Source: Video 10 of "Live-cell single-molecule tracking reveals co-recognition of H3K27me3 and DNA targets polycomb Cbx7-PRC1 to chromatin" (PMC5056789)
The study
The authors track single molecules of the five Polycomb Cbx proteins (Cbx2, 4, 6, 7, 8) in living mouse embryonic stem cells, and test whether the histone mark H3K27me3 is needed to target them to chromatin.

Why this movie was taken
It is one of a set filming each Cbx protein in Eed knockout cells. Eed is a core component of PRC2, the complex that deposits H3K27me3. The cells stably express HaloTag-Cbx4 at a low basal level (no doxycycline), sparsely labelled with the fluorescent HaloTag ligand JF549 (shown in green), so that spots can be followed as individual labelled molecules. Inclined (HILO) illumination is used to reduce background. Single panel; no DNA or nuclear marker is shown. Frames are 30 ms each without a dark interval; the printed clock runs from 0 to 14970 ms over 500 frames. Scale bar 2 µm.

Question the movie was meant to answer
How do individual Cbx4 molecules move in cells lacking Eed, and what share of them is stationary, slowly moving or fast moving?

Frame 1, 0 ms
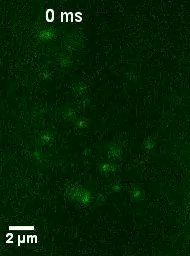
Cbx4 is a chromatin-reading subunit of canonical PRC1, the Polycomb complex that compacts chromatin and helps keep developmental genes silent in embryonic stem cells. In the classical model, PRC2 deposits H3K27me3, and the Cbx4 chromodomain recognises that mark and holds PRC1 at its target genes. These cells lack Eed, so PRC2 cannot maintain H3K27me3. Any Cbx4 molecule that stays put must therefore be held some other way, perhaps through its PRC1 partners or through contacts with DNA or RNA. The movie will test how much binding survives, by separating molecules fixed on chromatin from those moving slowly or diffusing freely through the nucleoplasm.

At the start, about twenty Cbx4 signals, many of them faint, are scattered over roughly 10 by 13 µm, an area that could hold one or two stem cell nuclei, though no marker shows the boundary. Several are compact, as expected of molecules that barely moved during the 30 ms exposure, and these are candidates for chromatin-bound Cbx4. Others are faint and spread out, so those molecules are either moving or out of focus. The broad, elongated patch at the lower edge of the group is too large for one sharp molecule and probably contains several. A single frame cannot show binding; persistence in place will.

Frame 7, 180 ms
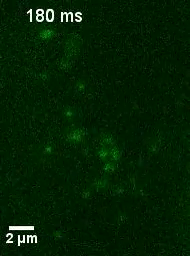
Cbx4 molecules are already sorting into different kinds of motion, and some hold position even though PRC2 is crippled. Two compact molecules near the middle and the bright signal at the top stay essentially in place for all 180 ms, far longer than free diffusion would allow, so they are probably chromatin-bound. In the right-hand cluster, two more signals, about 1.3 µm apart, also hold their places from the first frame, though others crowd over them from 120 ms. The compact molecule at the lower right also holds for about 120 ms, then broadens and is gone by 180 ms; unbinding, bleaching and leaving focus all remain possible.

Another molecule, at the left edge, moves about 0.5 µm in 60 ms, pauses for roughly 90 ms, then shifts again, as expected of slow or intermittently binding Cbx4. A central molecule, compact at first, seems to give way at 90 ms to a smear over 1 µm long, probably Cbx4 diffusing within one exposure, although crowding makes its identity uncertain. The lower patch resolves into two signals by 30 ms, supporting the idea that it held several molecules. Whether the stationary ones sit at Polycomb targets cannot be told here.

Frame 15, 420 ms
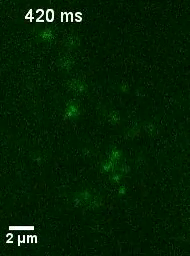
Cbx4 molecules still hold to fixed sites without Eed, while others keep moving past them. The two compact molecules near the middle have now stayed within about 0.3 µm for 420 ms, which strengthens the case for chromatin binding. The lower one broadens and brightens from 330 ms, probably as a second molecule overlaps it.

New binding may also be visible. Near the lower right, a broad signal at 210 ms gives way by 270 ms to a compact molecule that then holds its place. Just above it, another stays put from 300 ms. Both fit diffusing Cbx4 being captured, though the missing trajectories leave identity uncertain.

The left-edge molecule, compact at 210 ms, is replaced by a blur at 270 ms, suggesting release or defocus. Brief smears beside the persistent right-hand cluster suggest fast molecules passing through. The steady top signal is broad for one bound molecule, so my earlier reading is less secure; it could be several molecules or an aggregate.

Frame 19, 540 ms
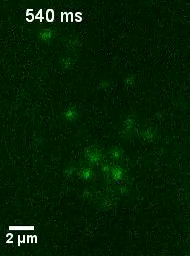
Cbx4 keeps exchanging between fixed and mobile states without Eed. The lower central molecule has held for 540 ms and is compact again, consistent with an overlapping second molecule having moved off. Its upper neighbour broadens by 450 ms and is gone by 480 ms, probably released, though bleaching or defocus could also end the signal.

In the right-hand cluster, two molecules hold position while another appears to separate from the lower of them after 480 ms, travelling about 1.2 µm in 60 ms. It stays compact between large steps, which suggests mobile Cbx4 that slows or binds briefly along the way. On the other side, a broad smear at 510 ms is replaced by a bright compact signal at 540 ms, a candidate for capture, although one frame cannot establish binding.

Of the two possible captures noted earlier, the lower one dims at 510 to 540 ms but stays within about 0.2 µm, now for 300 ms, so binding is more likely there than a chance pause. The upper one also keeps its place to 450 ms, then lies under brighter neighbours.

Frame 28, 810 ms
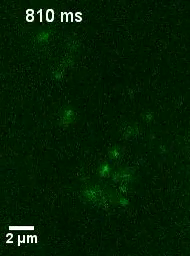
Cbx4 binding without Eed now splits more clearly into long-held and short-lived states. The lower central molecule has kept its place for 810 ms, despite brief neighbours and some broadening at the end. In the right-hand cluster, the upper molecule and the small one beside it also stay within about 0.2 µm throughout this interval, so both are probably on chromatin. The small one brightens at 810 ms, perhaps because a second molecule overlaps it. Below them, the compact Cbx4 that stopped at about 240 ms keeps its place throughout, blurred only briefly by neighbours; nearly 600 ms in one spot makes binding the simplest reading.

The bright signal that appeared in the cluster at 540 ms behaves differently: it shifts about 0.5 µm by 600 ms, spreads at 630 ms and is lost by 660 ms, a sequence more suggestive of release than of bleaching in place. That candidate capture was therefore brief.

An elongated smear at 780 ms probably records fast diffusion between the bound molecules. At the lower edge, a dim disc over 1 µm wide keeps its position, which freely diffusing Cbx4 should not do; it may be a held molecule out of focus.

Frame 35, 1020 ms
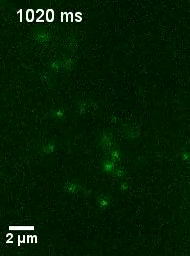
Cbx4 keeps a small core of long-held molecules in these Eed-deficient cells while others change state around it. In the right-hand cluster, the upper molecule and its smaller neighbour stay within roughly 0.3 µm of their starting places. Broad signals beside them at 840 to 900 ms are gone by 960 ms, probably mobile Cbx4 passing by. A fainter molecule below also holds for all 210 ms, so stable binding is not limited to the brightest signals.

The lower central site, held for 810 ms, does not last. By 870 ms it has given way to two separate molecules, and the one toward the outer side settles about 1 µm away. This suggests overlap followed by release, although identities are uncertain.

At the lower edge, the dim disc narrows to a bright compact molecule by 960 to 990 ms without moving more than about 0.4 µm. Because the disc had already kept its place for over 300 ms, a held molecule coming into focus fits better than a fresh capture, though replacement is possible. Near it, another compact Cbx4 jumps about 0.7 µm in 30 ms and is then lost, too mobile for stable binding.

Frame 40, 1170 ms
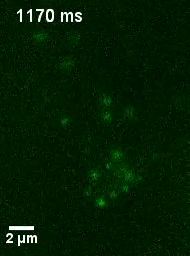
Cbx4 still shows a stable population in these Eed-deficient cells, and the bottom-edge molecule now looks securely held. It remains bright and within about 0.2 µm through all 150 ms. The upper molecule of the right-hand cluster and the fainter one below it also hold their places, so chromatin binding remains the simplest explanation.

The bright signal just beneath the upper molecule keeps its position but weakens sharply by 1140 ms. Losing one of two overlapping molecules would fit; so would a single molecule drifting out of focus.

Other Cbx4 stays mobile. A molecule beside the cluster shifts about 1 µm between 1080 and 1110 ms, pauses to 1140 ms, then gives way to a broad signal slightly inward, suggesting a brief stay. Above, a diffuse patch nearly 2 µm wide, in the same place since about 300 ms, swells at 1050 ms as something passes, remains to 1110 ms and vanishes by 1140 ms. Freely diffusing Cbx4 would not keep its place for 0.8 s, so this was probably a held molecule out of focus that was then released, bleached or lost. The compact central molecule of 1020 ms fades by 1080 ms; another signal appears nearby at 1110 ms and lingers, but may be a different molecule.

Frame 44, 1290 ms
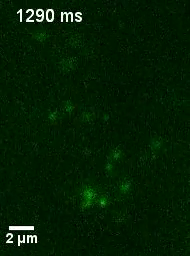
Cbx4 keeps its stable core in these Eed-deficient cells, with mobile molecules passing between the held ones. In the right-hand cluster, the upper molecule, the fainter one below it and the bottom-edge molecule all stay within roughly 0.2 µm for another 120 ms. The bottom-edge one has now held for more than 300 ms, which makes capture on chromatin more likely than a chance pause. The lower right molecule spreads at 1230 ms but is compact near its old place by 1260 ms; a passing molecule overlapping it would fit, as would brief release and rebinding.

On the cluster's inner side, a compact signal smears at 1200 ms, a very bright one appears at 1230 ms, and by 1260 ms it has dispersed. This is probably several mobile Cbx4 molecules overlapping for one exposure, so it is not evidence of binding. Toward the left, compact Cbx4 signals shift about 0.9 µm per frame, either one molecule pausing between steps or different molecules. The lower central molecule holds but dims.

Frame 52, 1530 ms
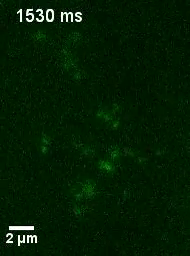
Cbx4 keeps its most persistent sites while a long stay ends. The bottom-edge molecule, in place since about 960 ms, is still compact at 1500 ms and gone at 1530 ms. Such a sudden end fits either release or bleaching, so its roughly 540 ms is only a minimum binding time. The lower right molecule instead dims unevenly until barely visible, perhaps drifting out of focus.

In the right-hand cluster, the upper molecule stays within about 0.2 µm. Its lower neighbour is joined at 1380 ms by another Cbx4, which remains close and probably contributes to the brighter overlapping signal at 1530 ms; this need not mean they share a binding site.

On the inner side, a compact molecule holds from 1410 to 1440 ms, but by 1500 ms only a diffuse cloud remains, suggesting a brief stay followed by mobile molecules. A left-edge molecule holds for 90 ms, a new capture candidate. The small central molecule persists to 1440 ms, then is lost among broad signals, probably new arrivals.

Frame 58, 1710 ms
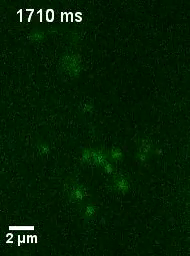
Cbx4 keeps its two right-hand sites occupied without Eed, while the surrounding pool changes state. The upper molecule and its lower neighbour stay within about 0.3 µm for all 180 ms. The lower signal narrows and dims by 1650 ms, consistent with the overlapping companion having left. The left-edge molecule also stays close to its place, so that capture candidate now looks more like chromatin binding.

Near the lower edge, a diffuse signal becomes compact at 1560 ms, then moves in steps of roughly 0.2 to 1 µm. If this is one molecule, it is slow-moving Cbx4, perhaps making brief contacts, and not stably bound. A small molecule inward of the cluster holds for only two frames, 1590 and 1620 ms.

Above the cluster, a broad group shifts about 1.5 µm by 1650 ms and is mostly gone at 1710 ms, suggesting mobile molecules leaving focus. Streaks and new signals inside the cluster at 1680 to 1710 ms probably record fresh diffusing Cbx4.

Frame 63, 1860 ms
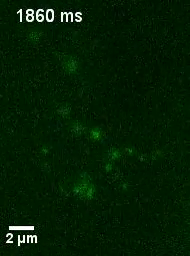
Cbx4 stays on its longest-held sites without Eed, while nearby molecules alternate between pausing and diffusing. In the right-hand cluster, the upper molecule and its lower neighbour keep within about 0.2 µm; the lower one swells only at 1800 ms, probably as a passing molecule overlaps it. The left-edge molecule also holds, though more dimly, strengthening its case for chromatin binding.

Inward of them, two compact molecules at 1740 ms shift or blur by 1770 ms and are gone at 1800 ms, too brief for stable binding. A smear at 1830 ms is followed by a bright compact signal at 1860 ms, possibly a new capture.

The lower-edge molecules repeatedly merge and separate, ending as a cloud about 1.5 µm wide, which suggests slow or transiently binding Cbx4. The lower right signal spreads at 1740 ms, but a faint compact one is near its old place from 1830 ms. Rebinding would fit, as would a dim bound molecule hidden beneath passing ones.

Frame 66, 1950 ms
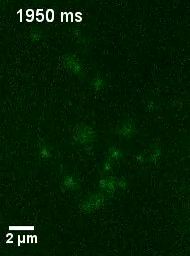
Cbx4 stays at its long-held sites without Eed, while the lower-edge group breaks up and the latest capture candidate fails. The upper molecule of the right-hand cluster, its lower neighbour and the left-edge molecule all keep within about 0.2 to 0.3 µm. The left-edge one is compact and brighter at 1950 ms, so its earlier dimming was not steady loss, perhaps instead a small shift in focus. A faint molecule outward of the cluster also holds throughout these 90 ms, probably on chromatin.

The compact molecule of 1860 ms is still near its place at 1890 ms, gives way to a weak, shifted smear at 1920 ms and has left by 1950 ms, consistent with brief contact followed by release.

The lower-edge cloud separates by 1890 ms into several signals that then shift and change shape from frame to frame. This supports overlapping mobile Cbx4 molecules; a single chromatin-bound cluster would not scatter over micrometres within 30 ms.

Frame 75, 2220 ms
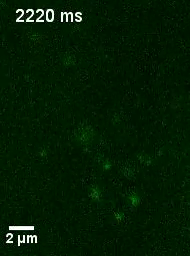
Cbx4 loses one of its longest-held sites in these Eed-deficient cells, while others stay occupied. The upper molecule of the right-hand cluster is still in place at 2070 ms and gone at 2100 ms, after about 2.1 s in one spot since the recording began. Release or bleaching would fit so sudden an end, and the start was not seen, so this is only a minimum residence time. Its lower neighbour and the faint molecule outward of the cluster stay within about 0.3 µm, and the left-edge one within about 0.4 µm, though it dims by 2220 ms. Chromatin binding remains the simplest reading for these.

The lower-edge group forms a bright streak over 2 µm long at 2040 ms, then changes orientation and separates by 2130 ms, probably because several mobile Cbx4 molecules overlapped. Compact signals there at 2220 ms are too recent to call bound.

Between the left edge and the cluster, a broad patch persists throughout. Freely diffusing molecules should scatter, so this may be slow or held Cbx4 out of focus, or several molecules.

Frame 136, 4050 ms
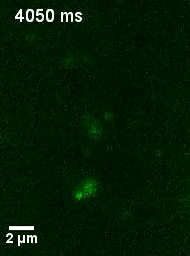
Cbx4 loses several long-held sites in these Eed-deficient cells. The last early site of the right-hand cluster, the lower neighbour of the one lost at 2100 ms, stays within about 0.4 µm to 3000 ms and is gone at 3030 ms. It had been occupied since the first frame, so some Cbx4 stays for about 3 s or more without PRC2, if one molecule occupied it throughout. The left-edge molecule is last seen at about 2550 ms, ending a stay of roughly 1.1 s. Under repeated exposure, bleaching of bound molecules could contribute as much as release, and the number of visible signals falls by about half over these seconds.

Outward of the cluster there are two sites about 1.6 µm apart. The nearer is followed to about 2.9 s; the farther is very dim in the middle of the interval and clear again from about 3.3 s, which could mean rebinding or one molecule passing through focus. The broad inner patch keeps its centre until about 3510 ms, then is lost within about 60 ms. That steadiness favours held Cbx4 out of focus over a cloud of diffusing molecules.

At the lower edge, the bright elongated signal at 4050 ms contains a compact molecule that has kept its place since 3930 ms, with a broader, moving partner beside it.

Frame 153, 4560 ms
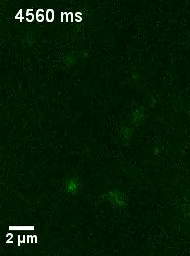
Cbx4 still finds stationary sites late in this Eed-deficient recording. The bright compact molecule at the lower edge keeps its place from 4050 to 4320 ms within about 0.2 µm, while the broad signal overlapping it separates by 4230 ms.

At 4320 ms a second compact molecule lies about 1.4 µm away and soon leaves. The held one then relocates: it sits about 0.3 µm away at 4350 ms and about 0.8 µm away at 4380 ms, and stays within about 0.2 µm of that new place to 4560 ms. Seeing it part-way between favours one molecule slipping from one site to another nearby over replacement by a newcomer, although it is dimmer and slightly broader afterwards. A short slide along chromatin, release and quick recapture, or movement of the chromatin itself would all fit.

The faint site outward of the former cluster is clearly occupied from 4320 to 4560 ms, supporting chromatin binding or repeated visits. A newer broad signal toward the centre breaks up by 4230 ms and is gone by 4320 ms, favouring mobile molecules. Spread signals elsewhere change position between views, as expected of diffusing Cbx4.

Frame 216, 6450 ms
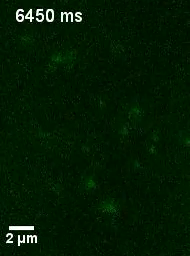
Cbx4 still makes stays of very different length in these Eed-deficient cells. The faint site outward of the former cluster is occupied through nearly the whole interval, drifting inward by about 0.4 µm, and a second signal appears about 1 µm away by about 5200 ms and stays. Both fit slowly moving, chromatin-bound Cbx4. A dim central site behaves differently: it has sat at exactly the same point since the start of the recording, brightened for about 200 ms around 4.8 to 4.9 s by what was probably a visiting molecule. So fixed a signal could be Cbx4 on immobile chromatin, but a non-specifically stuck dye is as likely.

The lower-edge molecule that settled by 4380 ms keeps its place to about 5190 ms, so it was probably bound for about 800 ms. The signal is shifted about 0.4 µm at 5520 ms and gone by 5820 ms. Its neighbours change shape and position, as mobile Cbx4 would, then vanish too. The outward sites remain visible, so a general focus loss is unlikely; release, bleaching and diffusion could all contribute. New signals at 6450 ms show that labelled Cbx4 is not exhausted.

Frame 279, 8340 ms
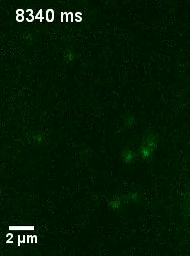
Cbx4 is again seen at long-lived stationary positions in these Eed-deficient cells, now mostly away from the lower-edge group. The signal near the top, present as a broad spot since the first frame, narrows to a compact one over this interval and stays within about 0.2 µm, while its total brightness hardly changes. That is what one held emitter rising into focus would do, so the site has apparently been occupied for over 8 s. At the left edge, Cbx4 held from about 6.5 s shifts by roughly 0.6 µm near 7100 ms, then stays within about 0.2 µm from 7200 ms. Chromatin binding independent of H3K27me3 is the simplest reading for the shorter stay; for the longest one, a stuck dye is also possible.

A new stationary molecule appears inward of the outward sites. Broad, bright signals at 7380 ms, probably overlapping or defocused Cbx4, are followed by a compact molecule about 0.9 µm away that keeps its place within about 0.3 µm from about 7600 to 8340 ms.

The outward sites now look less secure as fixed binding: their signals stretch and merge, and the brightest spot shifts by nearly 1 µm by 8040 ms, favouring slow Cbx4 or exchange between nearby sites. The lower-edge molecules are gone by 7380 ms, and fresh Cbx4 appears there from about 8100 ms.

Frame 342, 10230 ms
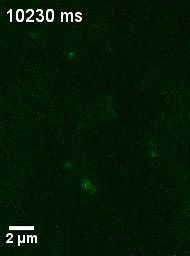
Cbx4 shows a long stay ending in movement rather than in a simple disappearance. The molecule inward of the outward sites keeps its place to 9210 ms, about 1.7 s in all. It then steps about 0.45 µm inward in 30 ms, pauses, steps again by about 0.4 µm, pauses to about 9390 ms, and continues in short hops until a signal lies about 1.8 µm away near 9500 ms, dimming on the way. Other molecules soon pass nearby, so identity is uncertain beyond that. Such stop-and-go motion is expected of Cbx4 that releases and touches chromatin repeatedly, instead of diffusing away at once.

The signal near the top, now sharply focused, stays within about 0.2 µm and has been present since the first frame, about 10 s. So long a signal under continuous exposure also fits a stuck dye, and without a nuclear marker I cannot confirm that it sits on chromatin. The left-edge molecule is gone by 8760 ms, after about 1.5 s at that exact place. The outward signal is broad to 9300 ms, then narrows and shifts by about 0.5 µm, probably as overlapping molecules left.

Toward the centre and lower edge, other signals change position from frame to frame, as expected of mobile Cbx4.

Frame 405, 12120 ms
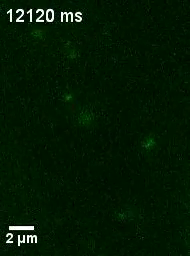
Cbx4 keeps two steady sites near the top of the field, both present since the first frame. One stays within about 0.2 µm and goes from compact to broad and dim by 12120 ms at roughly unchanged total brightness, so it is leaving focus, not being lost. The other, toward the top-left corner, creeps smoothly by several tenths of a micrometre and also persists. After about 12 s, held Cbx4, slowly moving chromatin or an aggregate, and stuck dye all remain possible.

The outward site now looks steadier than I judged: faint Cbx4 stays within about 0.3 µm, while the brighter neighbour about 1 µm away is gone by about 10600 ms. A held molecule with passing partners fits better than pure exchange.

Elsewhere Cbx4 turns over. The lower-edge signals vanish by 10560 ms. Left of centre, a molecule stays within about 0.3 µm for roughly 0.6 s, to about 11350 ms. Centrally, compact signals change position between frames, then a broad signal settles at about 11750 ms and holds, probably bound Cbx4 out of focus. At the lower edge a new compact molecule arrives at about 11600 ms and lingers within about 0.5 µm to 12120 ms, a slow or loosely held stay.

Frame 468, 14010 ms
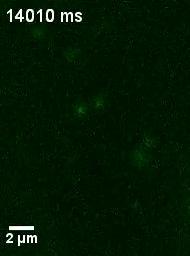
Cbx4 gains two new stationary molecules late in this Eed-deficient recording. At the lower edge, the molecule that had lingered since about 11600 ms moves about 1.2 µm in 60 ms, caught part-way at 12330 ms, and from 12360 ms stays within about 0.2 µm, fading only near the end. This is one of the clearest cases here of Cbx4 leaving one place and being held at another. Centrally, a compact signal shifts until about 12450 ms, then stays within about 0.2 µm to 14010 ms. If it is one molecule, it has been held for about 1.5 s. Cbx4 can evidently still find stable sites without PRC2.

To its right, a fainter compact molecule holds for about 0.6 s, from 12510 to about 13100 ms. A second central signal then settles about 1.5 µm from the captured one, but wanders by roughly 0.6 µm, suggesting slow or confined Cbx4. The broad patch nearby stays put to 12750 ms before shifting or being replaced, so it may have been held Cbx4 out of focus.

The outward site holds to 13080 ms, then its signal spreads and separates, leaving a faint remnant; release of one partner would fit. The top site, occupied since the first frame, remains dim and broad.

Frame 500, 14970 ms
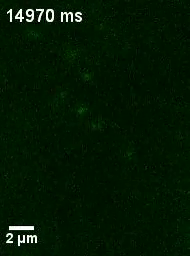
Cbx4 keeps one of its late captures to the end of the recording, still without PRC2. The central molecule has stayed within about 0.2 µm since about 12500 ms, some 2.5 s, apart from brief overlaps, while the second central signal closes in by 14160 ms and then separates or is lost, so that one was mobile. The top site, still dim and broad, and the slowly creeping top-left signal have both lasted the whole 15 s, though a stuck dye or aggregate remains possible. The lower-edge stay ends by about 14200 ms, after roughly 1.8 s.

Of the two outward signals, the fainter holds to about 14580 ms and is gone by 14640 ms; the other sharpens but wanders by about 0.8 µm, as expected of slow Cbx4. Broad signals come and go around the central molecule, probably diffusing or defocused Cbx4.

Stationary, slow and mobile Cbx4 thus probably all persist without Eed. Their shares need trajectory analysis, and whether Eed loss reduces binding needs wild-type cells for comparison.

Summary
Cbx4 is a chromatin-reading subunit of canonical PRC1. In the classical model its chromodomain anchors PRC1 to H3K27me3, which these Eed knockout cells cannot maintain. Cbx4 nevertheless stopped at fixed places throughout the movie, while other molecules kept moving. In the right-hand cluster, two molecules were in place from the first frame, one for about 2.1 s and its lower neighbour for about 3 s; a third, below them, held from 240 to about 1650 ms. Neighbours paused for only 60 to 200 ms, moved in steps near 1 µm, or blurred within one exposure. Several broad patches that kept their place for 0.8 to 1.7 s were probably held molecules out of focus, not diffusing ones.

Most early sites had emptied by about 3 s, through release, bleaching or loss of focus, but two signals near the top lasted all 15 s. New stationary molecules still appeared, at the lower edge from 3930 ms, inward of the outward sites from about 7600 ms, and centrally from about 12500 ms to the end. Cbx4 therefore probably exchanges between a mobile pool and chromatin contacts of varied duration that do not strictly need PRC2. Some long stays ended in hops, not in sudden disappearance.

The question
The movie answers this partly. Individual Cbx4 molecules show stationary, slow or intermittent, and fast behaviour. Stationary molecules are clearest from 0 to 3000 ms at the cluster sites and from 12500 to 14970 ms centrally. Stepwise movement is clearest at 9210 to 9510 ms, and smears at 90 and 780 ms suggest fast diffusion. The shares cannot be read by eye: stationary molecules stay visible and are over-counted, fast ones blur or leave focus, and crowding hides identities. Trajectory fitting is needed. In companion movies scored the same way, detections lasting 10 frames or more in one place were about two thirds for histone H2A, about 0.4 for Cbx4 in both wild-type and Eed knockout cells, and about 0.3 for free HaloTag-NLS. One movie each, with different background, cannot settle whether Eed loss reduces binding, and the NLS value shows that some apparent stays are not specific. In later tracking by a related approach in the same cell type, about 82% of H2A and 8% of HaloTag-NLS counted as bound (PMC5970213). Genome-wide mapping suggests that Cbx4 recruitment to Polycomb target genes depends strongly on H3K27me3 (PMC10168607), so the stays seen here may lie outside normal targets; this movie cannot tell.

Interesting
1. Cbx4 stays ranged from under 0.2 s to about 3 s, perhaps reflecting brief sampling and stable PRC1-dependent binding. I am moderately sure the durations differ, but bleaching shortens long ones. Time-lapse imaging with varied dark intervals, with bleaching measured on HaloTag-H2B, and Cbx4 chromodomain or PRC1-binding mutants would test this.

2. Held molecules sometimes hopped to a nearby place and stopped again: 0.8 µm in two frames at 4320 to 4380 ms, and 1.2 µm in 60 ms at 12300 to 12360 ms, each with an intermediate position seen. Cbx4 may be recaptured locally, where binding sites are dense. My confidence is moderate that each is one molecule, low for the mechanism. Sparser labelling and comparing return rates with simulated diffusion would test it.

3. Two signals near the top persist for all 500 frames. One barely moves, about 0.7 µm in 15 s, and broadens and sharpens at nearly constant total brightness from about 6 s, like a single emitter passing through focus. The other, brighter at first, creeps smoothly by about 1.6 µm and part-way back. These could be very stably bound Cbx4 on moving chromatin, a Polycomb body, or non-specific dye. My confidence is low. Co-imaging Ring1b and DNA, with unlabelled-Halo controls, would help distinguish these.

